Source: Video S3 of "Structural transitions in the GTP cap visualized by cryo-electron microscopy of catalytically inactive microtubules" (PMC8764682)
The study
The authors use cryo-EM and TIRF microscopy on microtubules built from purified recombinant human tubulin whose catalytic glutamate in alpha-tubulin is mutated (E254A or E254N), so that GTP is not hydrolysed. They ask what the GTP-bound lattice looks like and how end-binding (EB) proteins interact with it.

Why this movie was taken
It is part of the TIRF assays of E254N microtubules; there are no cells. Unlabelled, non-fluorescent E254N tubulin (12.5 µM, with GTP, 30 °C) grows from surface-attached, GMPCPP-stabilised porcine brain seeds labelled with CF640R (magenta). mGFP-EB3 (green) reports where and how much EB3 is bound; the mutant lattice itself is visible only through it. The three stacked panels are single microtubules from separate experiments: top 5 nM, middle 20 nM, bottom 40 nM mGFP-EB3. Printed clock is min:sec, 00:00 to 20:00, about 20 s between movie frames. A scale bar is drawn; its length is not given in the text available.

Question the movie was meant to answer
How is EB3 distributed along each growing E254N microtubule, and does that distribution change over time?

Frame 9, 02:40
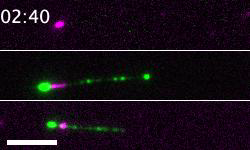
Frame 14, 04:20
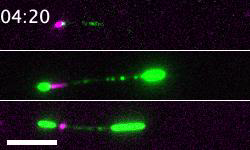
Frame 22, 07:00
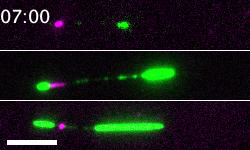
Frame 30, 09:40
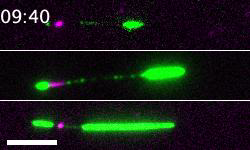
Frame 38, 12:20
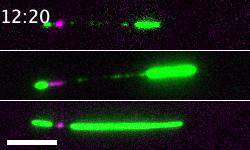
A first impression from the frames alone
EB3-rich state spreads toward the seed on one arm but not on the other arm of the same microtubule. In the frames, the long-arm boundary creeps inward for about 11 minutes and meets the seed by about 14:40. The short-arm zone, on the same microtubule in the same solution, never closes the small dark gap to the seed, and that gap appears to widen slightly. The two arms are an internal control for EB3 concentration, tubulin pool and imaging. If the long arm is the plus end, the two inner boundaries would have to travel in opposite directions along the lattice, so conversion might be polar: favoured toward the minus end and blocked or slow toward the plus end. Tubulin contacts along a protofilament are asymmetric, so a directional conformational wave is plausible, but this is inference. Alternatives are a different protofilament number or defect in the short arm, or a gap that is seed lattice whose label is too dim to see.

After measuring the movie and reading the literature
EB3-rich zone spreads on one arm only
On one hydrolysis-dead microtubule the EB3-rich state crept about 5 micrometres back to the seed on the long arm but stayed put beside a sub-micrometre gap on the short arm. Of only two short arms at this EB3 level that could test a one-way rule, the other appears to close its gap.

What cannot be tested comes first: the microtubules carry no polarity marks, the mutant lattice is unlabelled, green is clipped, and only two short arms at 40 nM EB3 are informative. One is pinned and one closes.

Microtubules made of E254N tubulin, which cannot hydrolyse GTP, bind EB3 weakly (dim) or strongly (bright). The first reader saw the bright state spread back to the seed on the long arm but not on the short arm of one microtubule, and proposed polar conversion.

The observation holds (n = 1). After drift correction, the long-arm boundary travels 4.9 um at 0.46 um/min and meets the seed at 14:00. The short-arm zone grows outward until about 05:20, but its inner edge never advances, leaving an apparent gap of 0.34-0.48 um. The slight widening is probably optical, because the zone narrows across the microtubule as well. The gap is probably dim mutant lattice, since a dim short arm existed before the bright patch, which began away from the seed. But the dark stretch is no longer than the seed looks, and a red-green offset along the microtubule could not be measured, so this is unproven.

The polar reading is not supported. In Movie S2, also 40 nM, one short arm's bright edge moves toward the seed by 6-7 px between frames 8-12 and 19-24, or 4-5.5 px relative to the near seed edge; halo explains about 1 px. That leaves 0.3-0.6 um of spreading in the direction said to be blocked. It is one event near the resolution limit, and against a still earlier baseline at the lowest threshold it nearly vanishes (0.6 px). It speaks against a strict rule, not against a milder bias. At 20 nM, three short arms keep gaps and one edge recedes, but two clear long-arm boundaries are immobile by eye too, so 20 nM cannot separate direction from concentration.

The simplest account is that each boundary is separately mobile or pinned. The paper already describes both, on different plus-end arms. Fig. 2D shows this microtubule, gap included, without comment, and the legend excludes minus-end arms from the reported analysis. Figs 3 and 6 and the supplement add no direction of spread. What is left as new is small: a moving and a pinned boundary on one microtubule, and one short arm that appears to convert toward its seed. The cause of pinning (protofilament mismatch, a defect, strain beside the seed) is untested. The searches found no paper measuring this direction, which is weak evidence of absence.

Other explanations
1. Strict polar rule (conversion only toward the minus end). For: the main 40 nM panel, 1 microtubule. Against: 1 of 2 informative short arms at 40 nM closes toward the seed. About 5%.
2. Polar bias (slower or rarer toward the plus end). For: 1 of 2 short arms pinned; S1 #2, #6, #9 keep gaps at 20 nM, #7's recedes. Against: 20 nM long-arm boundaries seen here are immobile too, and Fig. 2F counts stable boundaries on plus-end arms. About 12%; two arms cannot test it.
3. The gap is seed lattice or a red-green offset, so nothing was left to convert. For: dark stretch about as long as the seed; the long zone overlaps the seed by about 3 px. Against: early dim short arm beyond the seed and the distal start of the bright zone. About 13%.
4. The bright state truly retreats on the short arm. Against: transverse narrowing explains the 1 px. A few per cent; can coexist with the others.

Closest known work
PMC8764682 (source, opened): nearest. Same microtubule, long-arm conversion toward the minus end, and stable boundaries on other microtubules. Left as new: the two behaviours on one microtubule (n = 1), and one short arm converting toward the seed (n = 1).
PMC11893814 (passages opened): E254Q and mosaic microtubules; restates that E254N has segments of high and low EB affinity. No boundary direction in the passages read.
PMC7018511 (passages opened): E254A binds EB3 along the whole lattice. No boundary motion in the passages read.
PMC10022682 (opening of the abstract in search results only): review of kinesin-induced lattice changes that appear to propagate; different trigger.
Searches 19-21, 25, 26, 31, 32 returned no title or opening that measures spreading of the EB3-rich state on plus- versus minus-end arms.

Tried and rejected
First edge tracker locked onto the scale bar; redone with it cropped out. S1 #3 and #8 have mis-locked epochs (large negative values). S1 #7's short-arm edge recedes from the seed centre (8 to 15 px), which could be bright-to-dim on a short arm; n = 1, dimming seed, not claimed. S1 #6 advances about 2 px early (18.3 to 15.9), within what halo could give. My first figure for S2 (0.7 um from frame 12) used a favourable start frame; replaced by epoch medians and a range. The middle panel's short arm abuts its seed and is uninformative. Drift, thresholds, halo, dimming and frozen frames (none) were checked.

